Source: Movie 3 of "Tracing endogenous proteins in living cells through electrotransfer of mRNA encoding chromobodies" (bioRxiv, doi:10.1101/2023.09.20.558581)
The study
The authors electroporate cultured human cells with in vitro transcribed mRNA encoding chromobodies (nanobodies fused to a fluorescent protein) and test whether these can be used to follow untagged endogenous proteins (lamin A/C, Dnmt1, actin) by live imaging. Chromobody that is not bound to its target also fluoresces and can add background.

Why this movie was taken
It is the live-imaging test of the chromobody against DNA methyltransferase 1 (Dnmt1), an enzyme that methylates CpG sites in newly copied DNA. MRC5 cells (human fibroblast line) received the chromobody mRNA (50 ng in the figure legend; the text says only "optimal amount" and elsewhere gives 25 ng for MRC5) and were imaged from about 24 h after transfection. The single greyscale channel is taken to be the red mScarlet signal of the chromobody, bound or unbound; there is no separate DNA or cell-cycle marker. One wide-field view, many cells, 54 frames. No clock or scale bar is visible in the frames supplied; the frame interval is not stated (the methods give a maximum of 24 h).

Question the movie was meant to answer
Where is the Dnmt1 chromobody signal in individual living cells, and does its distribution change over time?

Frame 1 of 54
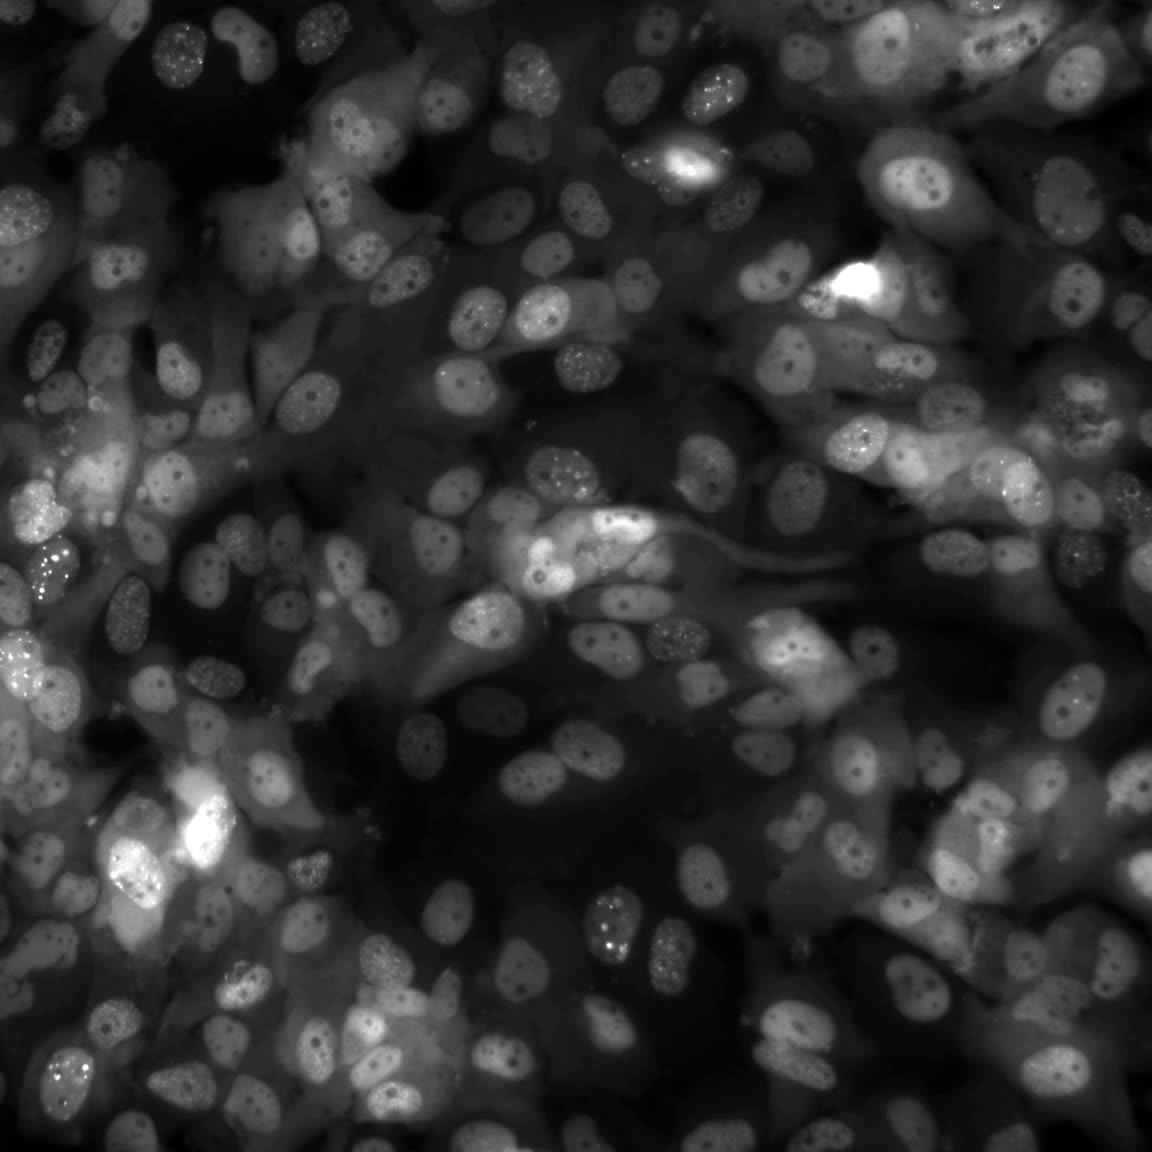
These human fibroblasts translate an electroporated mRNA into a chromobody, a nanobody fused to mScarlet that binds the cell's own untagged Dnmt1. Dnmt1 copies CpG methylation onto newly made DNA. In other work, PCNA and UHRF1 help bring it to replication sites, so it is diffuse in the nucleus for much of interphase and gathers into foci in S phase, typically many small ones early and fewer, larger ones late as heterochromatin replicates. The movie tests whether the chromobody follows that cycle without disturbing it.

About a day after transfection, most cells visible here make the probe, in very different amounts. It concentrates in nuclei, as expected if Dnmt1 retains it there, and is low in the round nucleoli. The population looks unsynchronised: many nuclei are evenly filled, some carry numerous fine puncta, and a few hold fewer, larger bright spots. The punctate nuclei are probably in S phase, but without a replication marker one frame cannot establish this, and aggregates remain possible. Brighter cells also fill their cytoplasm, probably with unbound chromobody in excess of Dnmt1, so nuclear brightness alone does not measure the enzyme. A few intensely bright, compact cells may be stressed or overloaded.

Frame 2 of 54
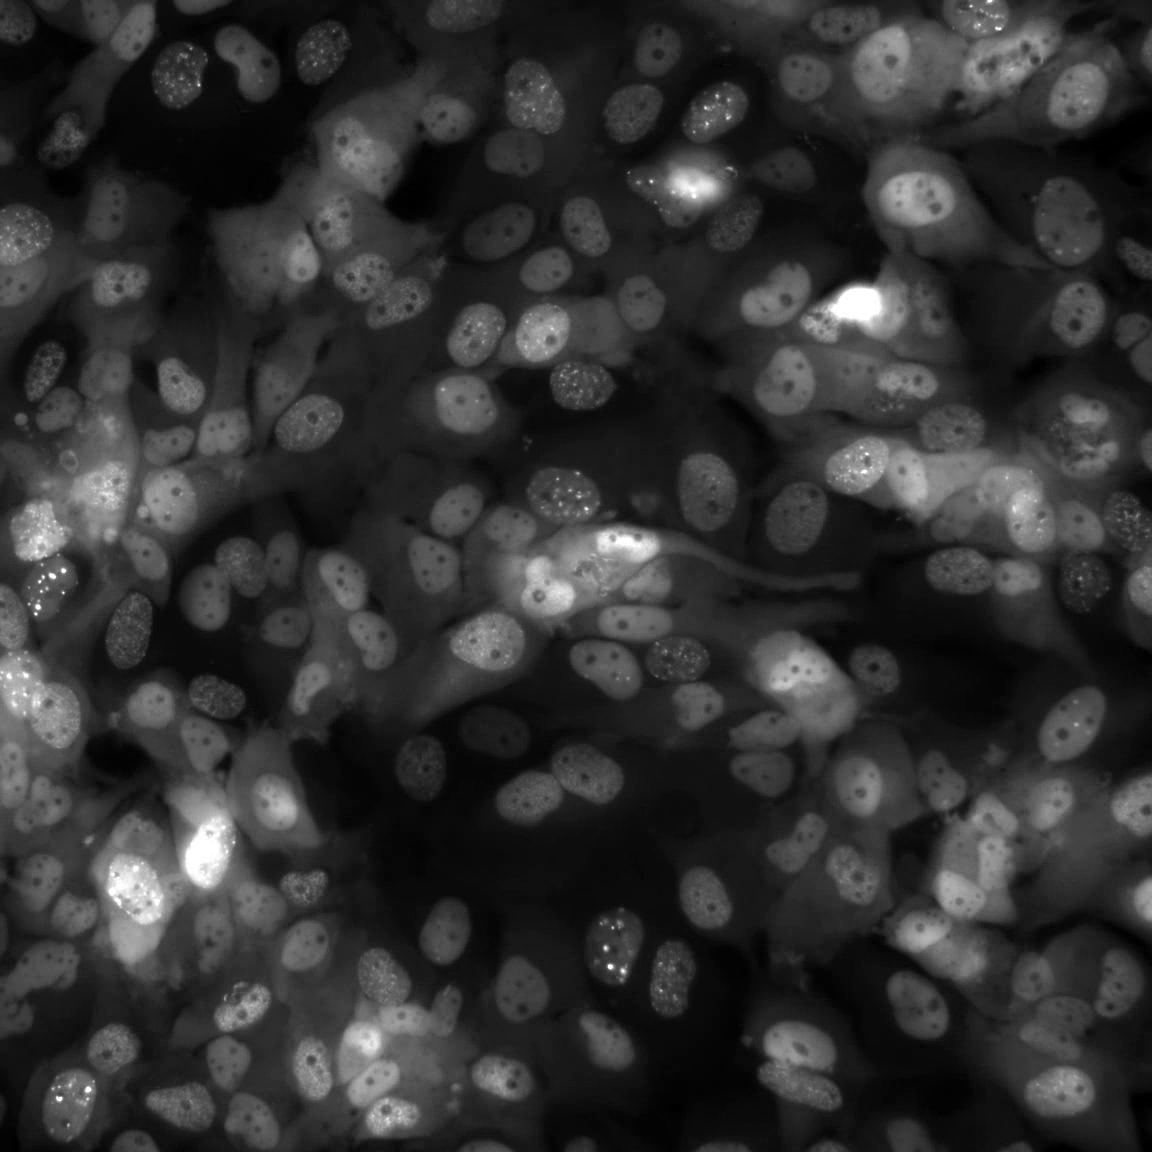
Little changed in the cells over this one interval, and that is itself informative. Nuclei keep their class of Dnmt1-chromobody pattern: finely speckled nuclei stay speckled, the few with larger bright spots keep them, and evenly filled neighbours with dark nucleoli stay largely even. The foci therefore outlast one frame interval. That fits replication sites, where individual Dnmt1 molecules are known from other work to exchange quickly while the site itself persists for much longer, and S phase takes hours. Stable aggregates would look the same so far, so only later dissolution or a change of pattern can separate the two.

Many puncta look crisper, but the focus is sharper across the field, so this is not evidence of new recruitment. All cells are displaced together, which is stage drift rather than migration. No cell visibly divides, and the brightest compact cells persist.

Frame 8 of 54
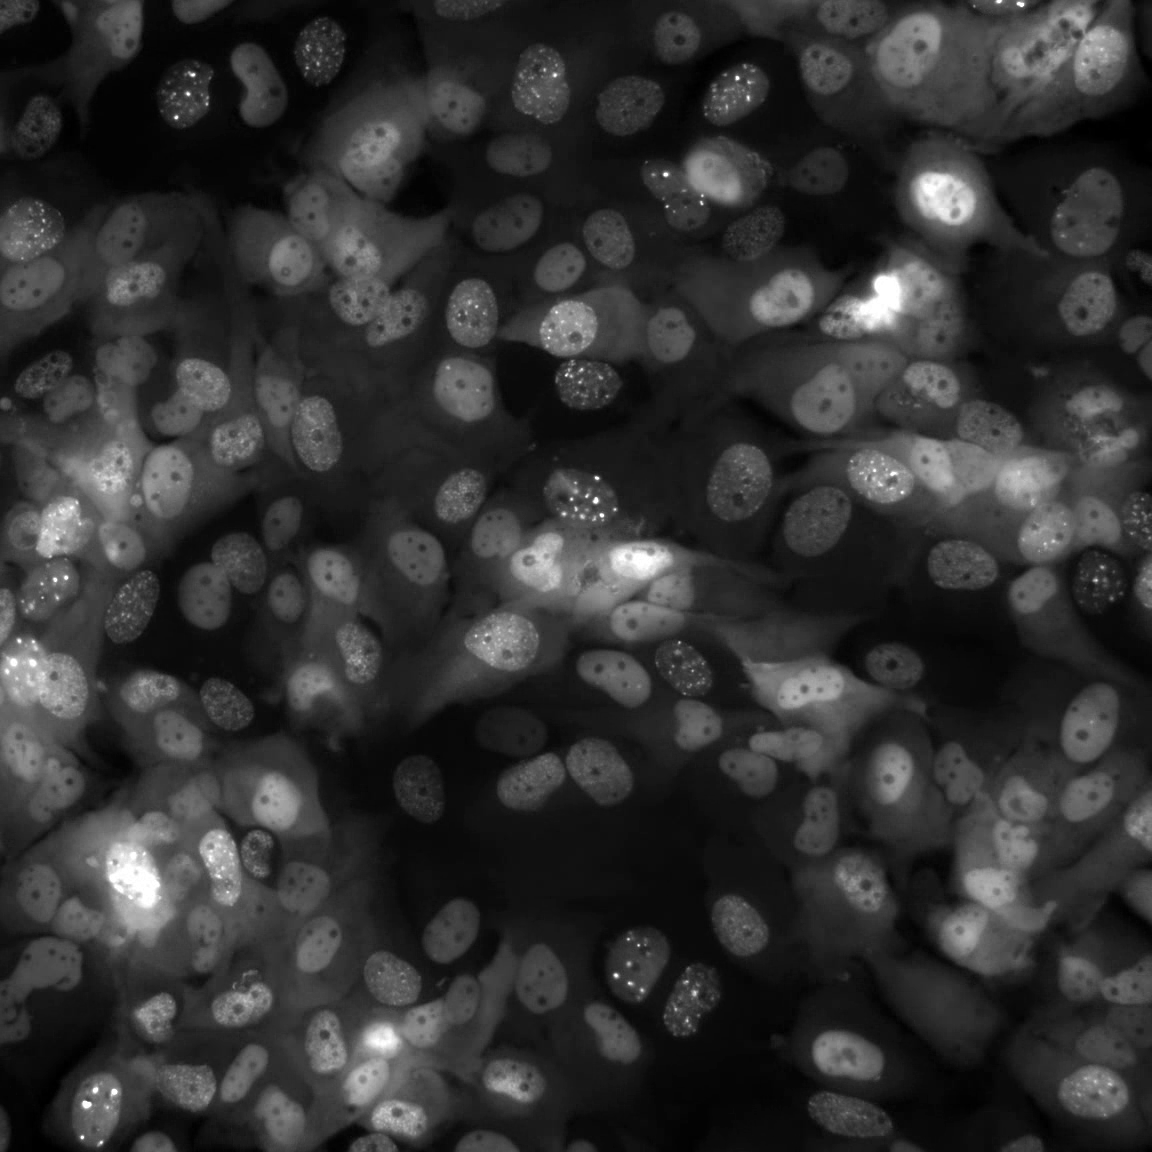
Most nuclei keep their Dnmt1-chromobody pattern while the fibroblasts around them move and change shape, so the foci outlast six intervals. The neighbouring pair with larger spots and the nucleus with bright spots near its poles keep them, and many even nuclei stay even. This fits replication sites in an S phase lasting hours, but still does not exclude aggregates. A few punctate nuclei show stronger spots, perhaps from more Dnmt1 gathering at replicating chromatin, though sharper focus in this frame could explain part of that.

The fastest changes are in the bright cells. One fibroblast withdraws its long process over the first few frames, probably by actomyosin contraction, and a compact neighbour spreads. Another compact bright cell opens to show an evenly filled nucleus beside a punctate one, so not every such cell was dying. One very bright cell dims abruptly, leaving a speckled nucleus there; it may have ruptured and lost unbound probe, or moved off an underlying cell.

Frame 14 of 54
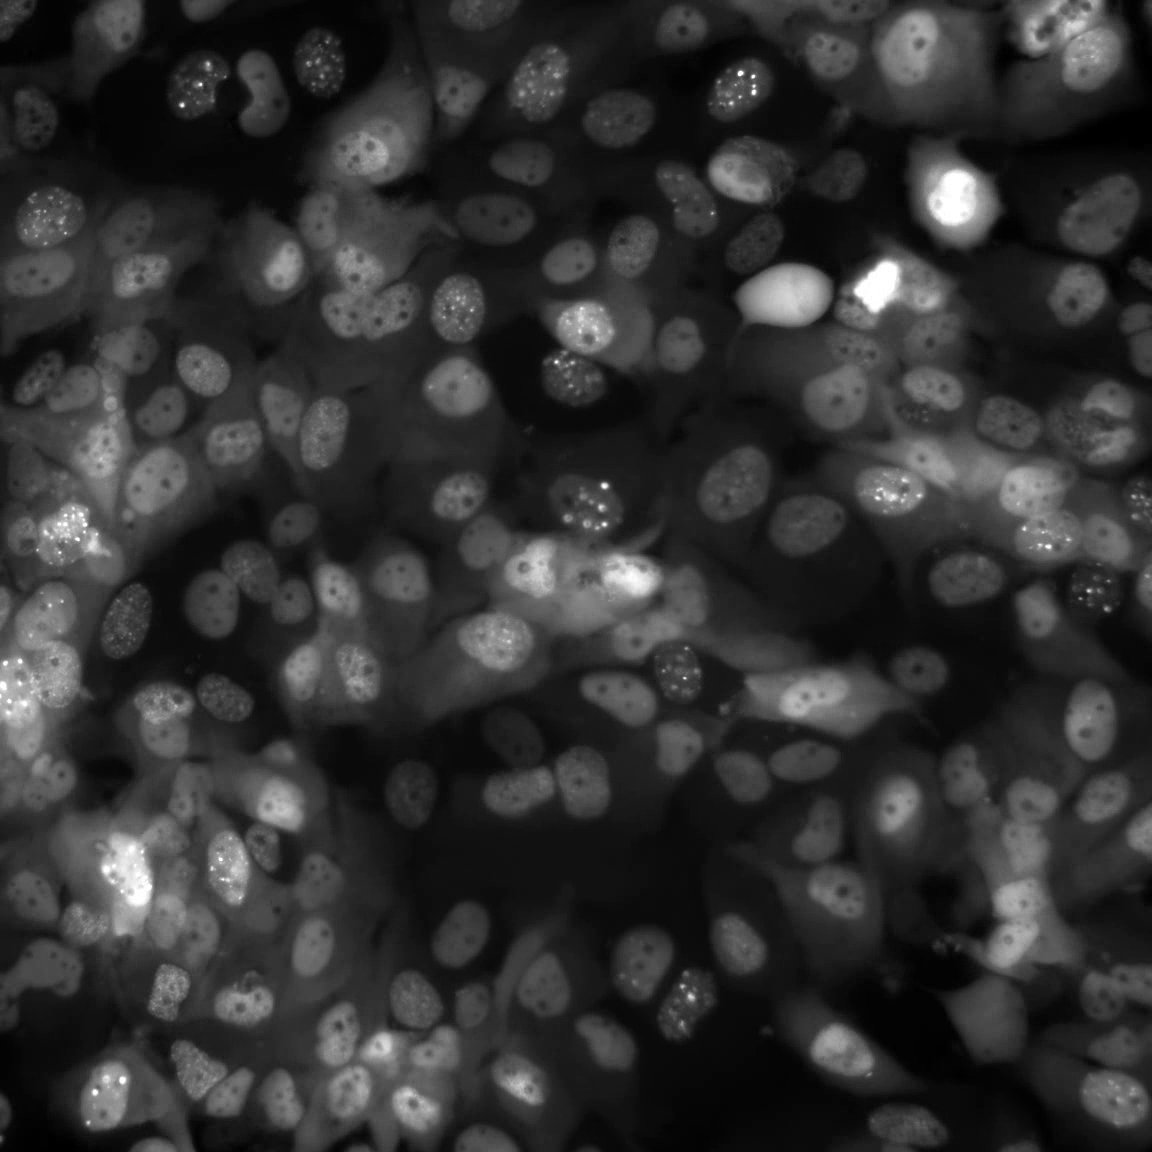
Some nuclei now clear their Dnmt1-chromobody foci, the first good evidence here that these are not inert aggregates. In the neighbouring pair with larger spots, one nucleus loses them progressively until it is nearly even, while its partner keeps bright foci, so defocus or bleaching across the field is unlikely to explain the loss. Dnmt1 is probably leaving late-replicating heterochromatin as that cell finishes S phase and returning to the nucleoplasm. The nucleus with spots near its poles still holds them, and a few others show fewer, more prominent spots, perhaps moving toward a late-S pattern.

A bright fibroblast with a distinct nucleus loses its nuclear boundary within one interval, then shortens into a smooth oval. Nuclear envelope breakdown has probably mixed nuclear and cytoplasmic chromobody. Over the last few frames a faint dim bar appears across the oval, probably a metaphase plate whose packed chromosomes leave little room for the probe. This makes stress-induced rounding unlikely, although the cell has not divided. Another bright cell retracts its process and rounds while its nucleus stays distinct, brightens and compacts, perhaps in prophase.

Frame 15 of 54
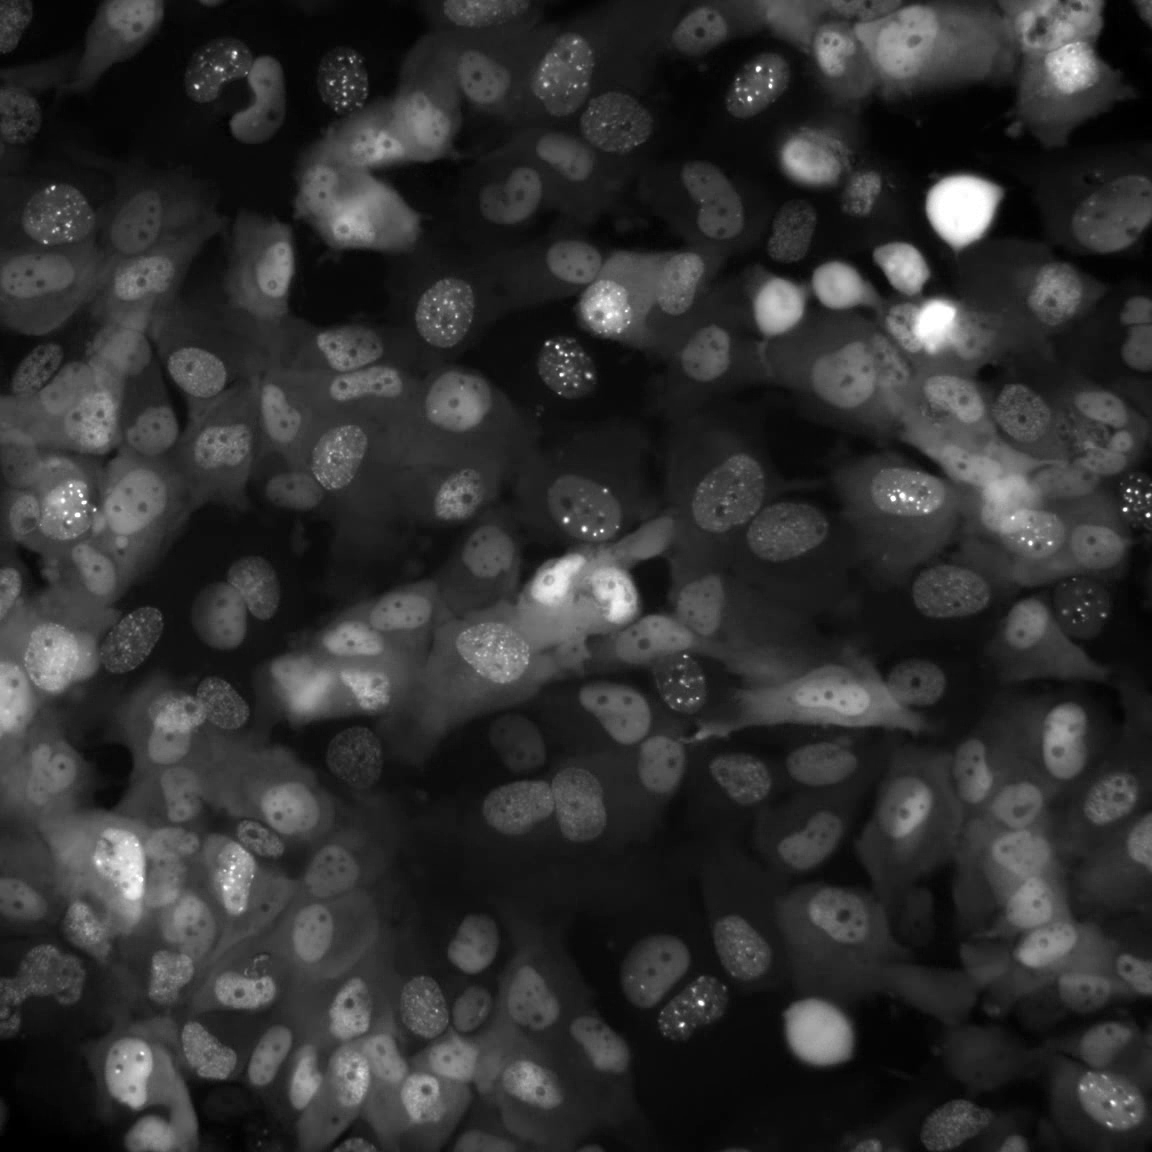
The cells have moved, reshaped and changed nuclear pattern far more than between any other neighbouring frames, about as much as six to ten ordinary intervals produce. Recording was therefore probably interrupted here, and what follows happened across an unknown gap rather than in one step.

During it the fibroblast suspected of mitosis has very probably divided. Two smaller rounded cells filled with probe lie where its oval was, and one keeps the oval's trailing fibre, so this chromobody load still permits division. A third compact cell beside them is of uncertain origin. Two other bright fibroblasts with distinct nuclei before the gap are now round and evenly filled, probably after nuclear envelope breakdown, although their chromosomes are unclear and death-related rounding cannot be excluded.

In interphase, an elongated nucleus with a few spots is now nearly even while other nuclei show crisper foci, so defocus is an unlikely cause and Dnmt1 has probably left its late replication sites. The nucleus with large spots keeps fewer of them, mostly toward its edge. Brighter spots elsewhere may partly reflect sharper focus.

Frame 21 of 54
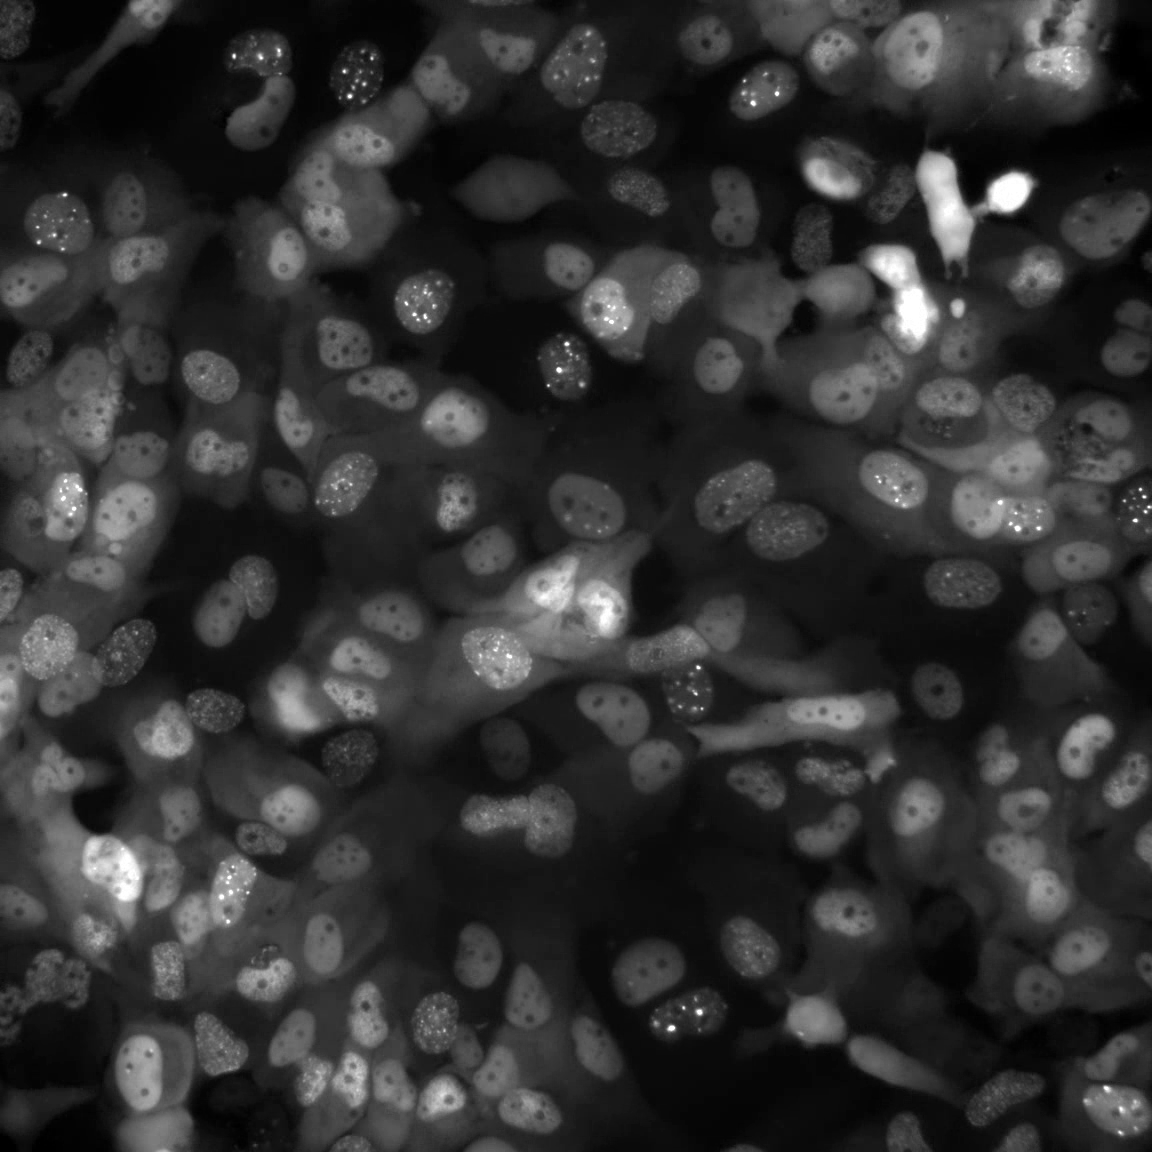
Both fibroblasts that had rounded up now divide, confirming that their loss of nuclear contrast was mitotic rather than death-related. The less bright one splits within two intervals and the brightest one an interval later; its daughters pull apart along a stretching bridge and are still joined by a thin thread. Even this very heavy chromobody load therefore permits division. The earlier pair of daughters flattens, especially one, which becomes broad and faint. Neither shows clear nuclear enrichment yet, because reimport may be incomplete or cytoplasmic probe may hide the nucleus. Elsewhere, a dim fibroblast with an indented nucleus loses its nuclear outline within one interval and becomes an evenly filled spindle, probably another envelope breakdown.

In interphase, a smooth, bean-shaped nucleus near that spindle becomes finely speckled over two or three intervals, its graininess roughly doubling while other smooth nuclei nearby do not change. Dnmt1 is probably gathering at replication sites as this cell enters S phase. Another spotted nucleus gradually loses most of its foci while others keep theirs, which supports local dispersal at the end of S phase over field-wide bleaching.

